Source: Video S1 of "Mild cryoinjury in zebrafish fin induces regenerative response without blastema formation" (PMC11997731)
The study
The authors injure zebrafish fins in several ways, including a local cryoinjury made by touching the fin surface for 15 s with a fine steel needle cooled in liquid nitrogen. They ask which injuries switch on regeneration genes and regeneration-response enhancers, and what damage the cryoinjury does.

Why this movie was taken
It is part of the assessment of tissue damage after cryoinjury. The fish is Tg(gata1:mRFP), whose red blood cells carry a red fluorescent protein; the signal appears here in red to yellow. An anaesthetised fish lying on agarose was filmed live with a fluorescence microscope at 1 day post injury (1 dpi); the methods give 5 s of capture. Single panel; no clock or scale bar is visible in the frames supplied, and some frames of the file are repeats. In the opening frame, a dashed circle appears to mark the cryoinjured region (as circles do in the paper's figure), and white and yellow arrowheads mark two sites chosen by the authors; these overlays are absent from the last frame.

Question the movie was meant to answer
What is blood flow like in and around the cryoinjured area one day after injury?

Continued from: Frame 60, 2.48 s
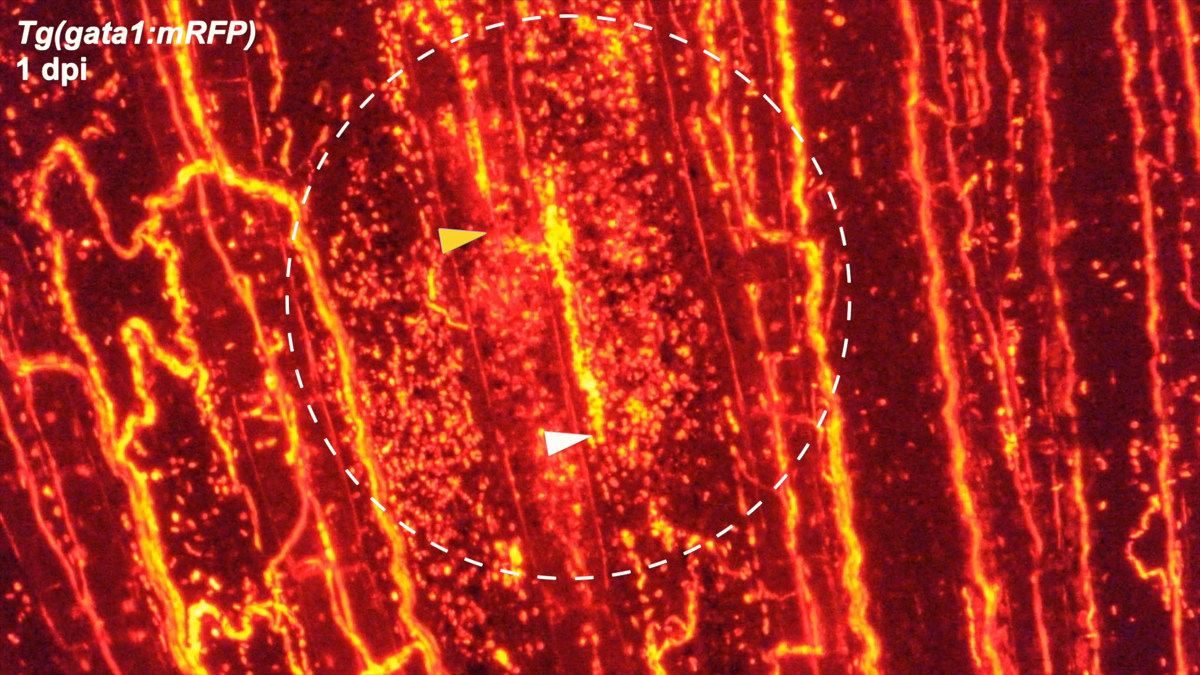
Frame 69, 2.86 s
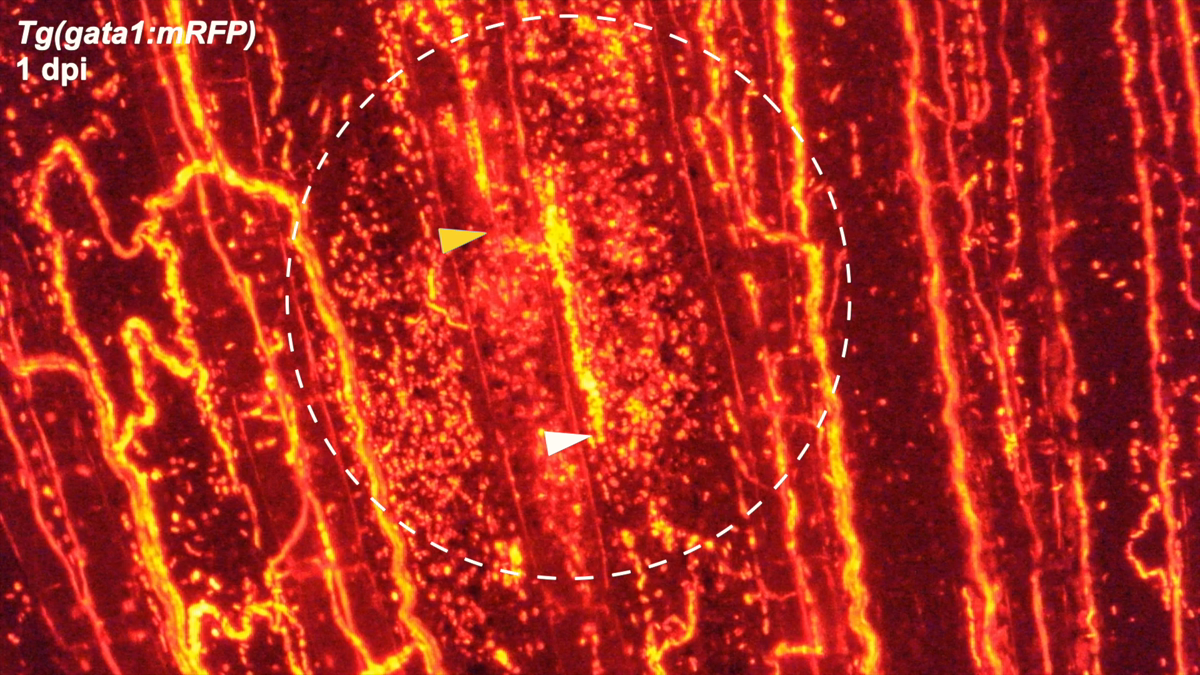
Red cells are still passing through a narrow vessel just inside the circle, so the injury's margin on the less tortuous side is perfused. The thread beside the flank vessel, nearly continuous before, now keeps only a short upper streak, with a gap below it. Its cells have moved outward along the ray by close to a cell length, as in earlier steps, so the gap is plasma following a train of red cells rather than a narrowing of the vessel.

In the ray farthest from the wound, a fine curved side branch shows more of its course as red cells fill it. These changes come at the start of the interval and the pattern then holds, about 0.4 s after the previous step.

The central scatter, the segment at the yellow arrowhead and the packed column at the white one keep their arrangement across this step, again favouring extravasation and stagnation. The cells in the thin vessel along the central ray move outward again. Perfusion therefore declines steeply toward the injury's centre, without stopping at the drawn circle, and one slow route persists through the core.

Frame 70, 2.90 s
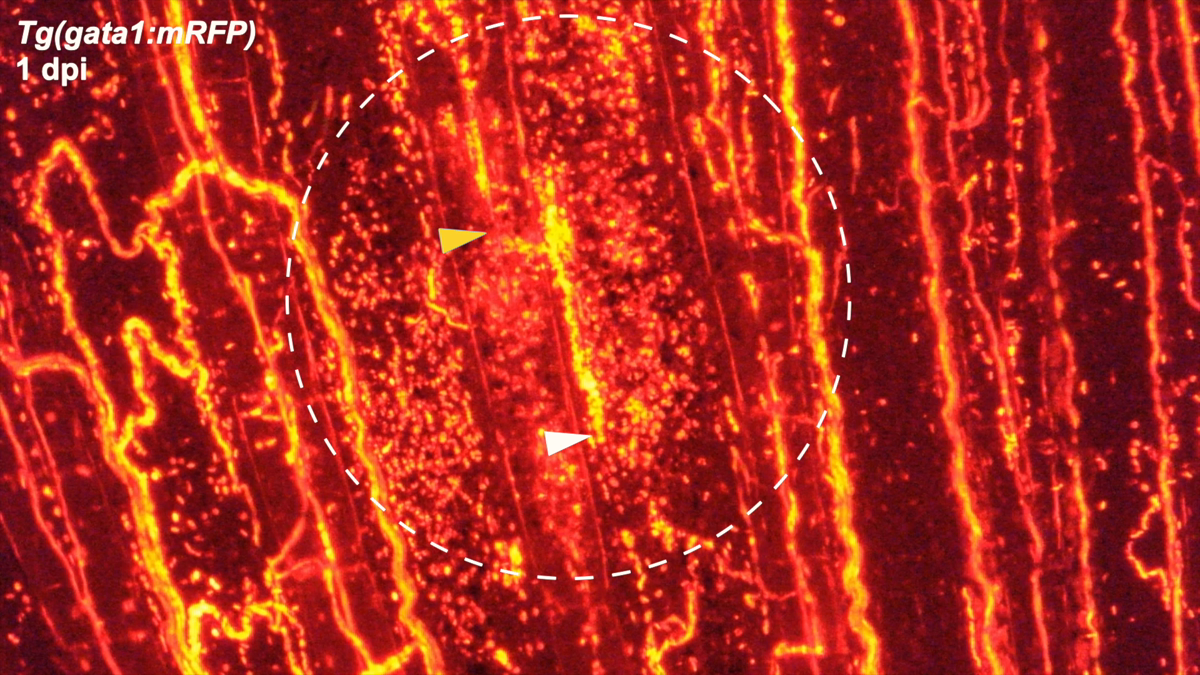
Red cells enter fine branches reaching into the soft inter-ray tissue next to the wound, so perfusion there extends beyond the ray vessels. On the wound-facing side of the nearest uninjured ray, a short stub on the large vessel lengthens into a thin hooked thread that reaches a brighter cell already lying there. Nearer the circle, an isolated beaded streak lengthens into a continuous line. Both vessels were there already but held too few red cells to show. The train advances away from the large vessel, which strengthens the idea that some lone cells in uninjured inter-ray tissue lie within capillaries.

In the same step, a beaded vessel deeper in the ray becomes a thread, while a connecting branch above it loses its far end, as expected of passing trains of cells.

Just inside the circle, the link to the less tortuous flank vessel becomes more broken, consistent with a gap of plasma. The central scatter and both arrowhead sites keep their arrangement, again favouring stagnation, and the thin central vessel again moves its few cells outward.

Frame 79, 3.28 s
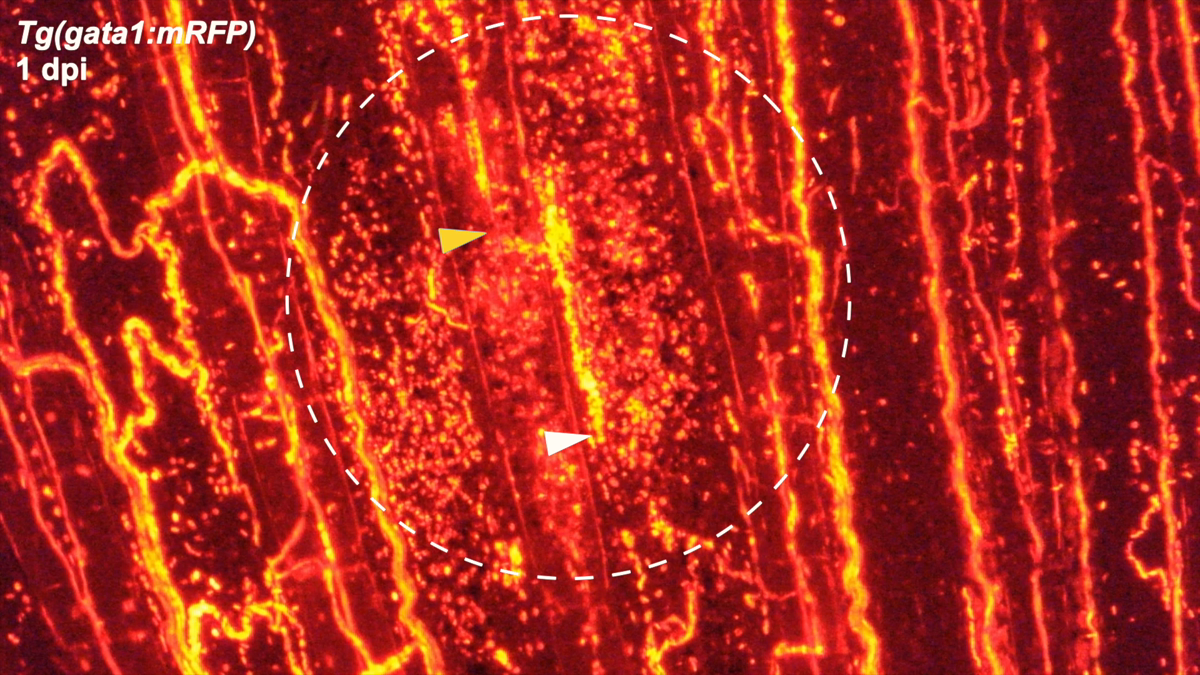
The red cells hold one pattern throughout the fin over this interval. The threads that had just filled beside the wound persist unchanged, and so do the central scatter and both arrowhead sites. This is probably another run of repeated images, so it says nothing new about flow or stagnation.

The held pattern does show a working route beside the damage. On the tortuous flank, a large filled vessel arches across the tissue. In the steps before this one, the texture of its column moved away from the point where a ray vessel joins it: blood came in along that ray vessel and divided, part going to the trunk at the injury's edge and part to the winding vessels on the other side. Blood is therefore leaving this ray by both limbs. A similar curved link joins vessels in the nearest uninjured ray at about the same level along the fin, so the arch is probably normal venous anatomy. It may carry diverted blood or have widened since the injury, but without an image taken before freezing neither can be told.

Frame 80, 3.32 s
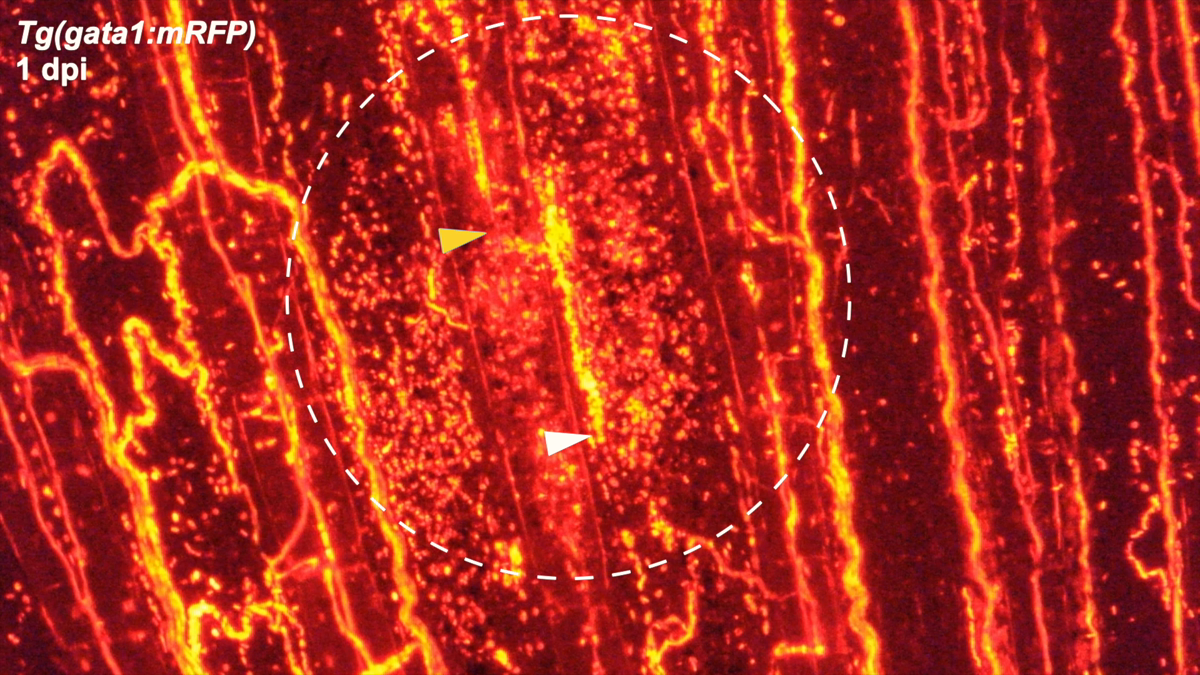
Red cells move on along the fine branch beside the wound, so blood is passing through these inter-ray capillaries rather than just filling them. The hooked thread next to the nearest uninjured ray has left its origin, and its cells now form a short oblique streak crossing where its tip lay, farther along the same vessel. The brighter cell at the tip, which had sat still for well over a second before the train reached it, is no longer there. It had therefore paused rather than lodged for good.

Deeper in the ray, red cells bridge gaps in a beaded vessel, while several bright cells along it hold their places. They are probably stuck to the wall or in side branches, without blocking flow.

Just inside the circle, the link to the less tortuous flank vessel turns smooth again as cells pass. On the tortuous flank, cells also advance in a curved branch outside the injury.

The central scatter and both arrowhead sites stay unchanged across this step, again favouring stagnation, while the thin vessel along the central ray still moves its cells slowly outward.

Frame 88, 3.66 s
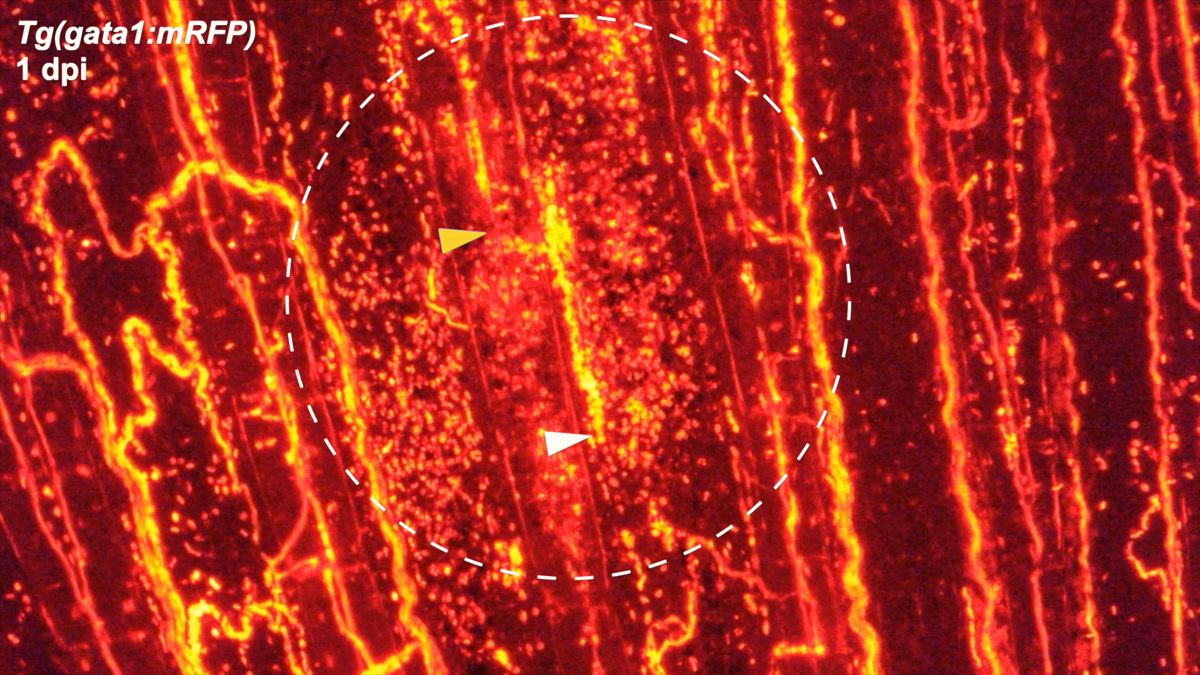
The red cells show no resolvable redistribution anywhere in the fin over this interval, neither in the inter-ray branches that had just moved their cells on nor at the wound's centre. This is probably another run of repeated images, so the unchanged scatter and arrowhead sites add nothing to the case for stagnation.

Vessels on the tortuous flank do differ in texture. Red cells in the winding vessels form dense, grainy columns with ragged edges, and single cells can almost be made out, whereas the straight ray vessel passing beneath the arch is thinner, dimmer and smooth. The winding columns are slow rather than stagnant: at each earlier step their grain moved by only about a sixth to a quarter of a cell length, less than half the shift of the trunk along the injury's edge. The straight vessel gave no readable shift. Fast cells blurred during the exposure would look like this, so it may be the ray's artery, but few cells or a deeper position could also make it smooth and dim, so this remains a guess.

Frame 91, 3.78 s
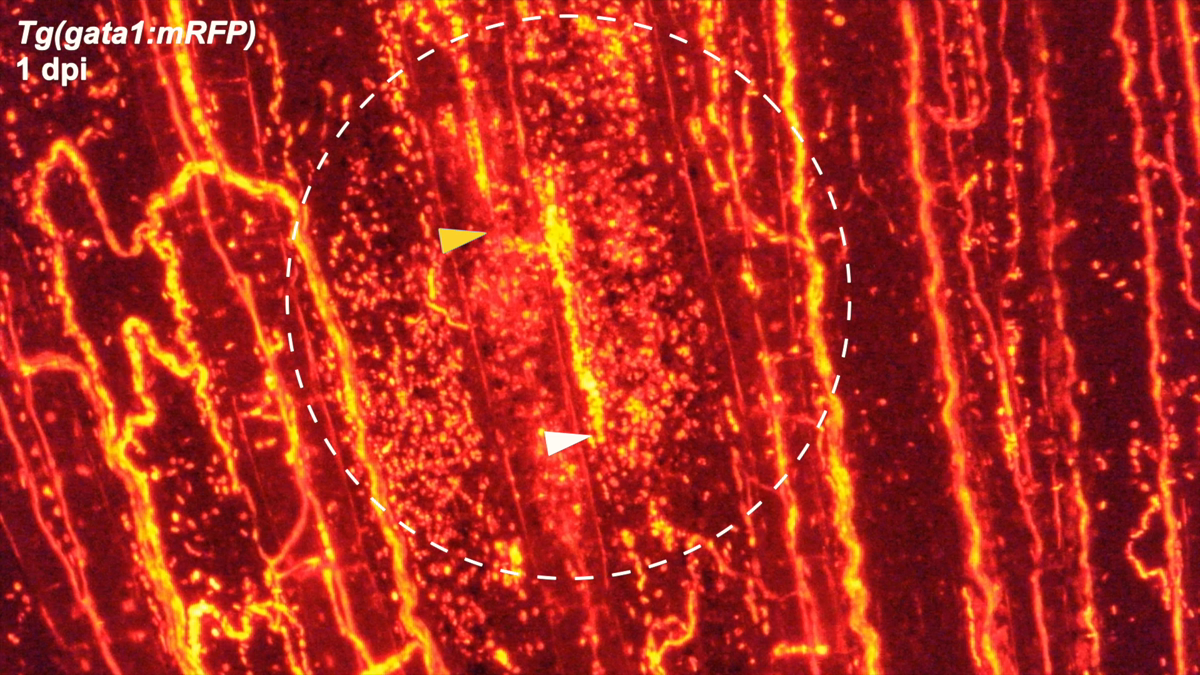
Red cells pass on through the capillaries beside the wound, and one train divides at a fork. In the inter-ray tissue nearest the circle, the short oblique streak separates: most of its cells have moved on into the limb that runs along the ray, a short streak lies in a branch heading toward the flank vessel, and a faint line leads back to a brighter cell at the streak's other end. One inter-ray capillary therefore shares its cells among several outlets, including one leading toward the injury's margin. In the adjacent ray, a second fine cross-link appears below an already filled one, beside the curved segment. Two parallel links could let blood bypass a brief blockage in either.

The changes come in one step, about 0.4 s after the last, and then hold.

The central scatter and both arrowhead sites keep their arrangement across this step, again favouring stagnation in the packed column, although very slow creep there remains possible. The few cells in the thin central vessel advance outward, by about a quarter of a cell length in its inner part and close to one farther toward each end.

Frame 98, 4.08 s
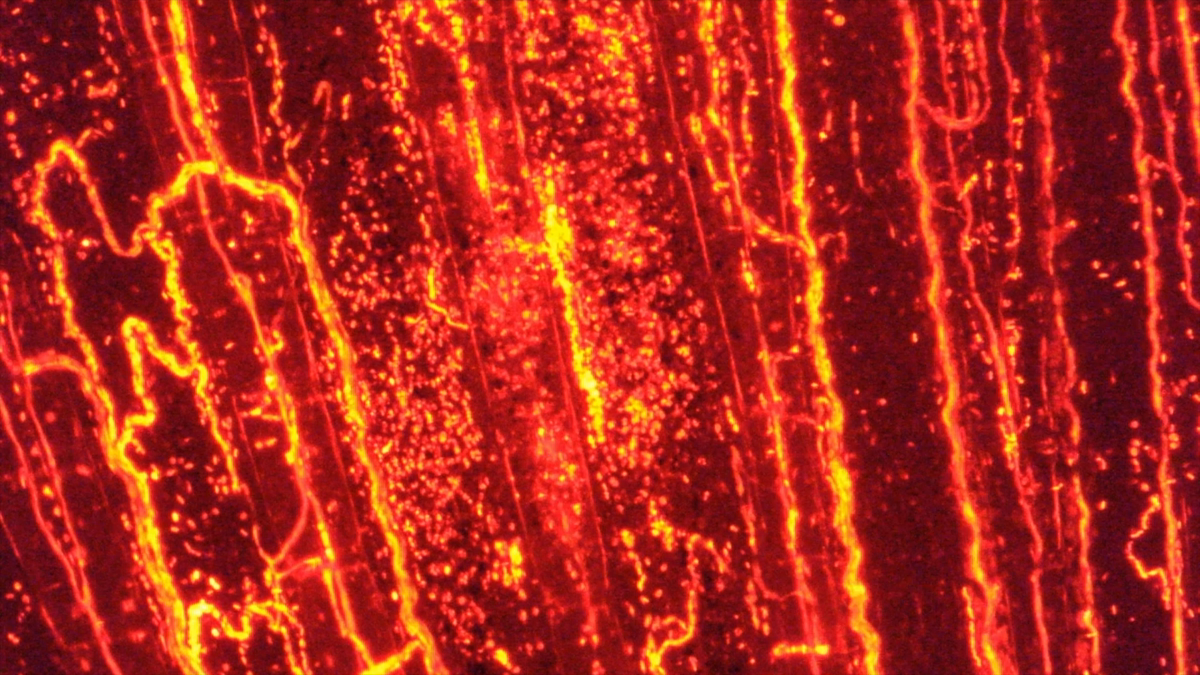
Red cells round the bend of a fine capillary loop just outside the injury on the tortuous flank, clear evidence that small vessels there are perfused. Near the margin, beyond the arch, cells that had gathered at the top of the loop and in the limb nearer the wound now stretch over the bend into the other limb, tracing a thin hairpin. An earlier train took the same path in the first seconds, so this is a lasting vessel with one direction of flow. In the inter-ray tissue on the opposite flank, the faint oblique line is lost and a streak running along the ray joins the cells ahead of it. These changes come in one late step.

The authors' marks are now gone, and no large filled vessel was hidden beneath either arrowhead: the segment and packed column still end there. The thin central vessel passes where the white one lay, and its few cells continue outward. The packed column and the scatter around it keep their arrangement across this step, whereas the flank columns shift, again favouring blocked flow and extravasated cells over most of the core.

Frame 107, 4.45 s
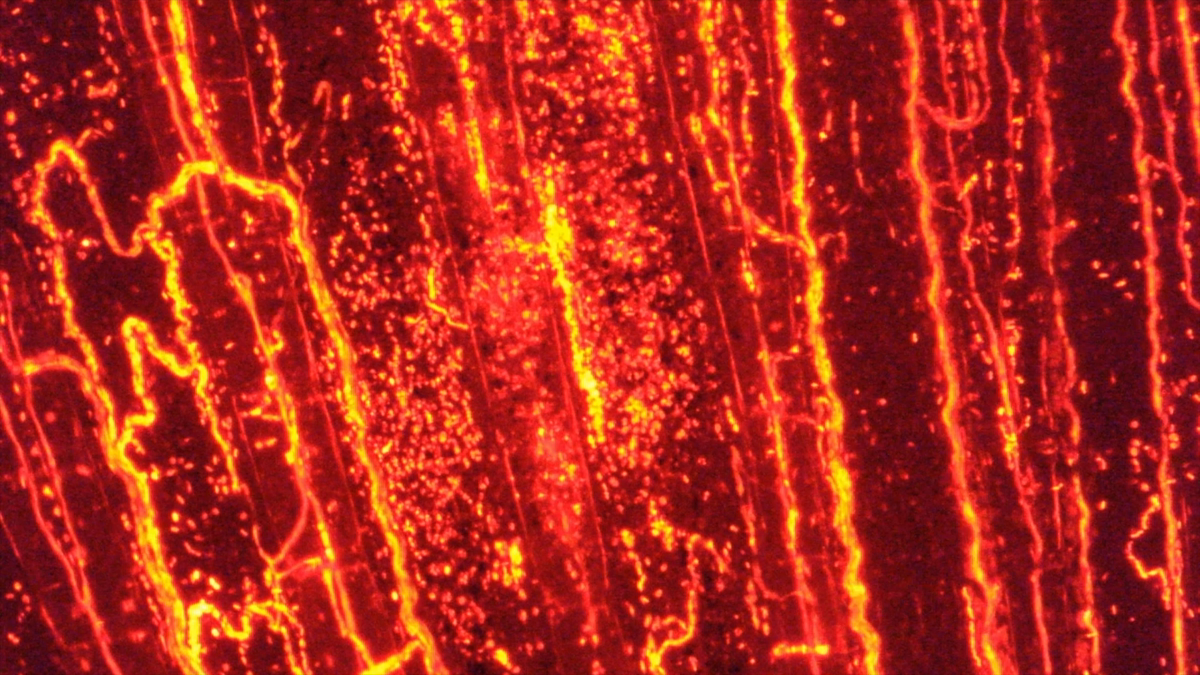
The red cells show no resolvable redistribution over this interval. The hairpin loop on the tortuous flank and the inter-ray streak on the opposite side stay as they were, so this is probably another run of repeated images and adds nothing to the case for stagnation.

The held pattern does say something about the lost blood. Most scattered cells in the wound still appear as separate, sharply bounded bodies, so many have probably kept their membranes and mRFP a day after injury. Some of these bodies could instead be phagocytes that have swallowed red cells, which this marker cannot show. The haze lies mainly along the central ray, beside the packed column, where lysed or deeper blood could contribute.

Not every cell that looks scattered is outside a vessel. Toward the margin on the tortuous side, two irregular files of red cells within the circle have crept toward the fin base by about a cell length since the start, while cells around them stayed fixed. They probably lie in capillaries with very slow flow.

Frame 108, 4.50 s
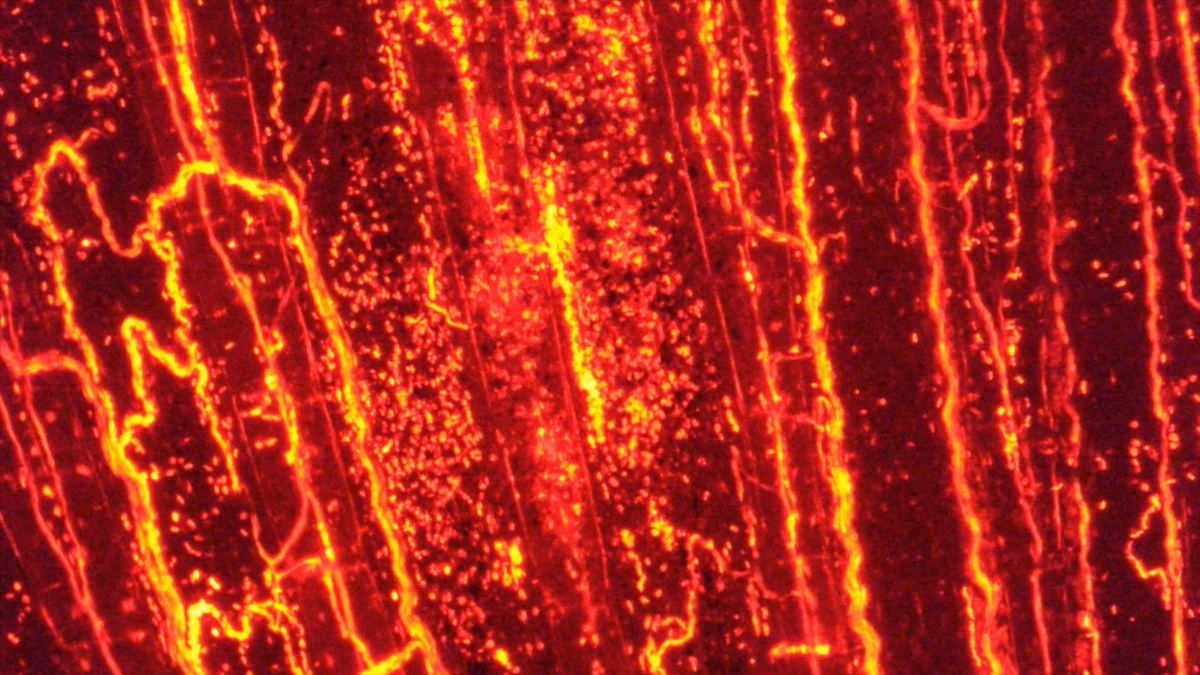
Red cells re-enter fine branches on both sides of the wound in one abrupt step, so perfusion around the injury continues. On the wound-facing side of the nearest uninjured ray, a thin hooked thread again leaves the large vessel along the course of the one that filled and emptied earlier, so it is a lasting vessel seen only when cells enter it. A cross-link inside that ray fades meanwhile; cells had just moved along it toward the large vessel, so it may supply the thread by crossing that vessel.

In the farthest ray, the cross-branch carries a stronger column into the neighbouring vessel, while that vessel thins above the junction. Blood may be arriving through the link, but the two snapshots cannot prove it.

On the tortuous flank, the cells in the hairpin move over its bend and farther down the limb away from the wound, and a faint oblique thread appears beneath the arch.

The central scatter and both blind-ending columns again keep their arrangement, favouring extravasation and stagnation, while the thin central vessel moves its cells outward.

